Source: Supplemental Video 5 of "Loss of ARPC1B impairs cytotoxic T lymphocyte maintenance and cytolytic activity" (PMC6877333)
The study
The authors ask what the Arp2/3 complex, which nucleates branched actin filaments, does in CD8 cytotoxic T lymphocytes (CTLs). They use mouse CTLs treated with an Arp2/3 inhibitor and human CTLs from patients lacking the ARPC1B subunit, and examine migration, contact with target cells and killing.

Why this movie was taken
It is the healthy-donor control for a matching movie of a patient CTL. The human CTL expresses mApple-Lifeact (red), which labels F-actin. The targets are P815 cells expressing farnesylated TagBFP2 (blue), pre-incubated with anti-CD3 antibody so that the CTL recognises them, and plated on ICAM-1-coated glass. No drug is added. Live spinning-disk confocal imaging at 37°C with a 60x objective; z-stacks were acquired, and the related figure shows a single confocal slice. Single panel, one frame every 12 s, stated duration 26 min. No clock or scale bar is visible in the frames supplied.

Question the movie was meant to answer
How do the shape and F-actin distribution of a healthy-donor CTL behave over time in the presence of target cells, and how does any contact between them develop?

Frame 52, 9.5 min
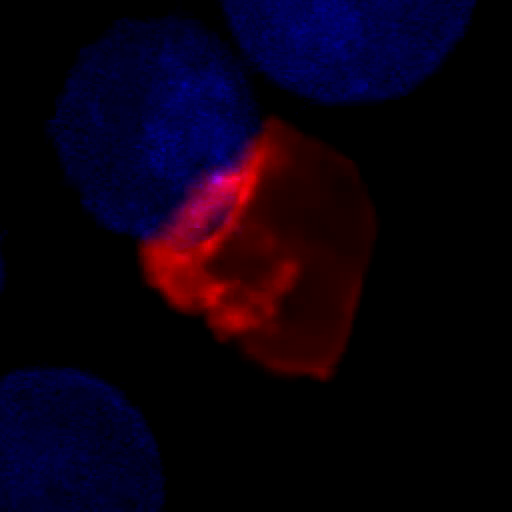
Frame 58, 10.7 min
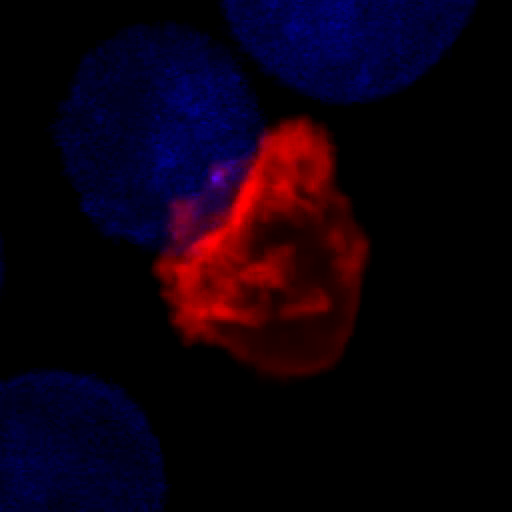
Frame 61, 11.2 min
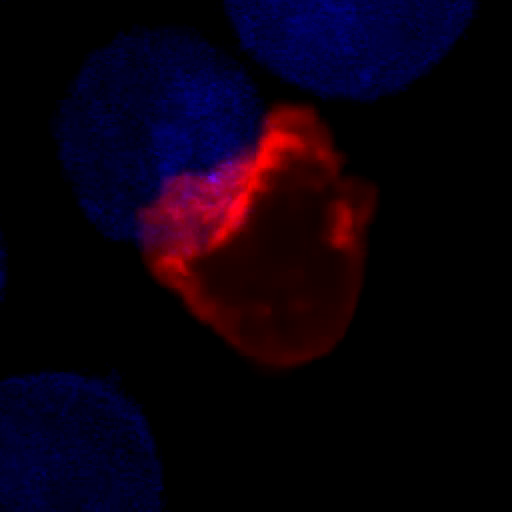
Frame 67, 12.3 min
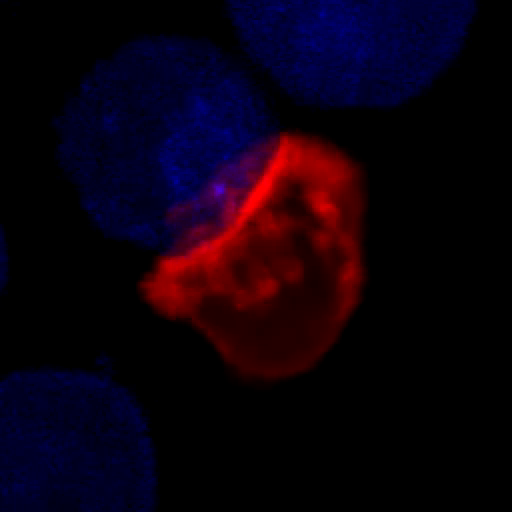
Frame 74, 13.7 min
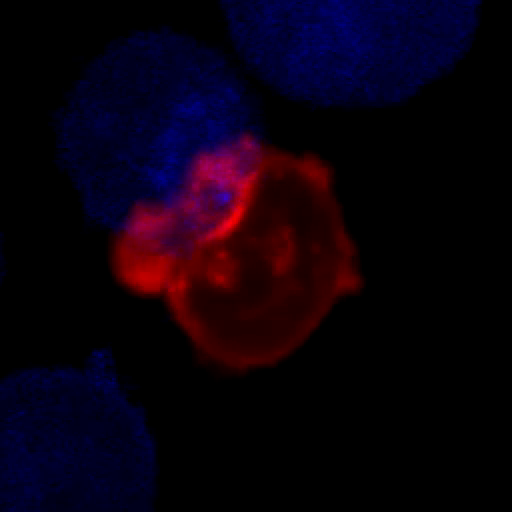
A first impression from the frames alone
The actin pulses may be one wave travelling round the synapse, not a sheet switching on and off. Seen: the sheet moves along the contact in several cycles. Overlap reaches the far-shoulder end at 10.3 min. The next sheet is strongest near the near shoulder at 11.0-11.2 min and spreads to the far end by 11.8 min. At 17.0 min the ring has a large lobe at the far end. Far-shoulder or far-interface Lifeact is strong after several sheet peaks (10.7, 12.3-12.5, 15.9, 17.8, 19.3 min). The sequence is not identical each time; at 13.7 min the near shoulder bulges instead. Known: travelling waves of actin nucleation occur in other cells. Inference: a wave circulating round a tilted synapse would make one optical slice appear to alternate between sheet, shoulder and body. The notes treat these as separate events.

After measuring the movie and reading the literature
Killer cell's actin sheet beats and sweeps sideways
In one killer T cell gripping its target, an actin sheet rose and fell about every 105 seconds and in five of eight cycles swept clearly from one side of the contact to the other, alternating with a bulge at the far edge, but the movie does not show the actin running all the way round the contact.

The idea that one actin wave circles the synapse did not pass its direct test: the rim has no consistent handedness (asymmetry 0.14, p = 0.51), and no return leg is seen. The decisive 3D kymograph needs z-stacks that are not supplied. What remains is a narrower but real behaviour in one human CTL.

After engaging its target, the cell repeatedly pushes an actin sheet over it and withdraws it. Ten peaks recur about every 105 s, more regularly than red noise predicts (p <= 0.001). The far shoulder shares the rhythm and is bright when the sheet is small (r = -0.64, p = 0.011; unnormalised -0.60, p = 0.017). Consecutive frames show the far lobe of the sheet becoming the far shoulder as another sheet starts.

Within the sheet the near side usually leads. The mean lag is 1.6 frames per 100 pixels (0.7-2.1) and stays above zero in six alternative analyses. Five of eight cycles sweep clearly; one is consistently flat or slightly reversed and two change sign with the method. Counted by sign alone, five of eight is not convincing (p = 0.36), and two cruder timing methods each found two reversed cycles. The first reader's description, including its irregularity, is right.

A full-strength injected rotation is detected by the handedness test, but one of 0.6 strength is not, so a weak circuit remains possible. Body Lifeact lacks the rhythm. Rocking is the main rival: body motion accounts for up to 47% of sheet variance, although its coherence with the sheet is within chance (p = 0.15), and the sweep survives correction, barely in the in-phase version. Tilt out of the plane is untested.

The best reading is a lamellipodial cycle that sweeps an arc and alternates with the far shoulder. Its molecular cause is untested. The patient cell shows no such rhythm, nor do two mouse cells, but those are three single cells, two filmed briefly.

The source paper mentions ruffles, accumulation and central depletion, with five sparse stills and fixed-cell scoring; the cycle is not described in what I read. The nearest opened paper shows continuing peripheral projections and rearward flow in CTL synapses, and NK cells spread in waves. The rhythm and lateral sweep in one human CTL are what is left as new: a new case of a known kind.

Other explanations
1) Full wave circulating round the rim: about 15%. For: the near sheet, far sheet, far shoulder order; one direction favoured in the first three 28-frame windows (0.55-0.92). Against: p = 0.51 overall, no direction in the second half, body-side coherence 0.23-0.33, no body rhythm. Power limit: an injected rotation was detected at 1x local amplitude (p = 0.007), not at 0.6x (p = 0.07) or 0.3x (p = 0.29), so a weaker circuit is not excluded.
2) CTL rocking or tilt moving the same actin through the view: about 18%. For: body centroid moves sideways at the sheet period, sd 11.9 px, coherence 0.71; regressing body motion removes 18% of sheet variance in phase and 47% at any phase. Against: that coherence is within chance (p = 0.15), so is the rear body (0.54 vs null 95% 0.64), and the sweep survives correction. Out-of-plane tilt is untested.
3) Synchronous switching or patches without consistent direction: about 5%. For: 3 of 8 cycles, leading mode at null. Against: mean lag above zero in all six variants.
4) Registration, bleaching, saturation or splice artefact: about 2%.

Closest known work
Nearest opened: PMC4448150, mouse CTL-target lattice light-sheet. Same: actin projections keep forming round the synapse periphery of an engaged CTL. Differs: rearward flow (0.31 um/s); no rhythm or lateral sweep in the passages read. What is left as new: in one human CTL, a ~105-s rhythm, lateral sweep and sheet/far-shoulder alternation on a live target.
PMC2707003 (opened): NK cells on anti-NKG2D spread in waves extending in all directions, then slowly contract, with an F-actin ring. Differs: NK cell, flat surface, not one-sided.
PMC12936205 (opened): outward actin waves in primary CD8 synapses on bilayers, about 45-50 nm/s. Differs: outward, basal, slower.
PMC8966475 (opened): CTL edge protrusion and retraction and actin recovery on anti-CD3 glass; no lateral rhythm in passages read.
PMC5762918, PMC11378572 (not opened; search text): cortical waves in immune/mast cells. PMC7380942 (not opened): periodic RhoGTPase waves in migrating cells.
Lateral membrane waves in spreading cells (Dobereiner and colleagues): memory only, not found by search; a lead.

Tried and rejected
Rim-wide handedness: not significant, with a positive control. Complex modes: leading mode at null. Phase winding: ambiguous, body-side coherence low and a 180-degree step between sheet and far shoulder. Rocking as sole cause: correlated motion within chance and sweep survives regression, tilt not testable. Normalisation as the cause of antiphase: rejected, unnormalised r = -0.60. Per-cycle time-centroid slopes were mixed (6 of 8 positive); the phase-lag method was adopted after seeing them, so the lag result is exploratory. My first draft blamed window overlap for the mixed signs; that was not tested and is withdrawn. Other-movie overlap pulses: no matching rhythm.

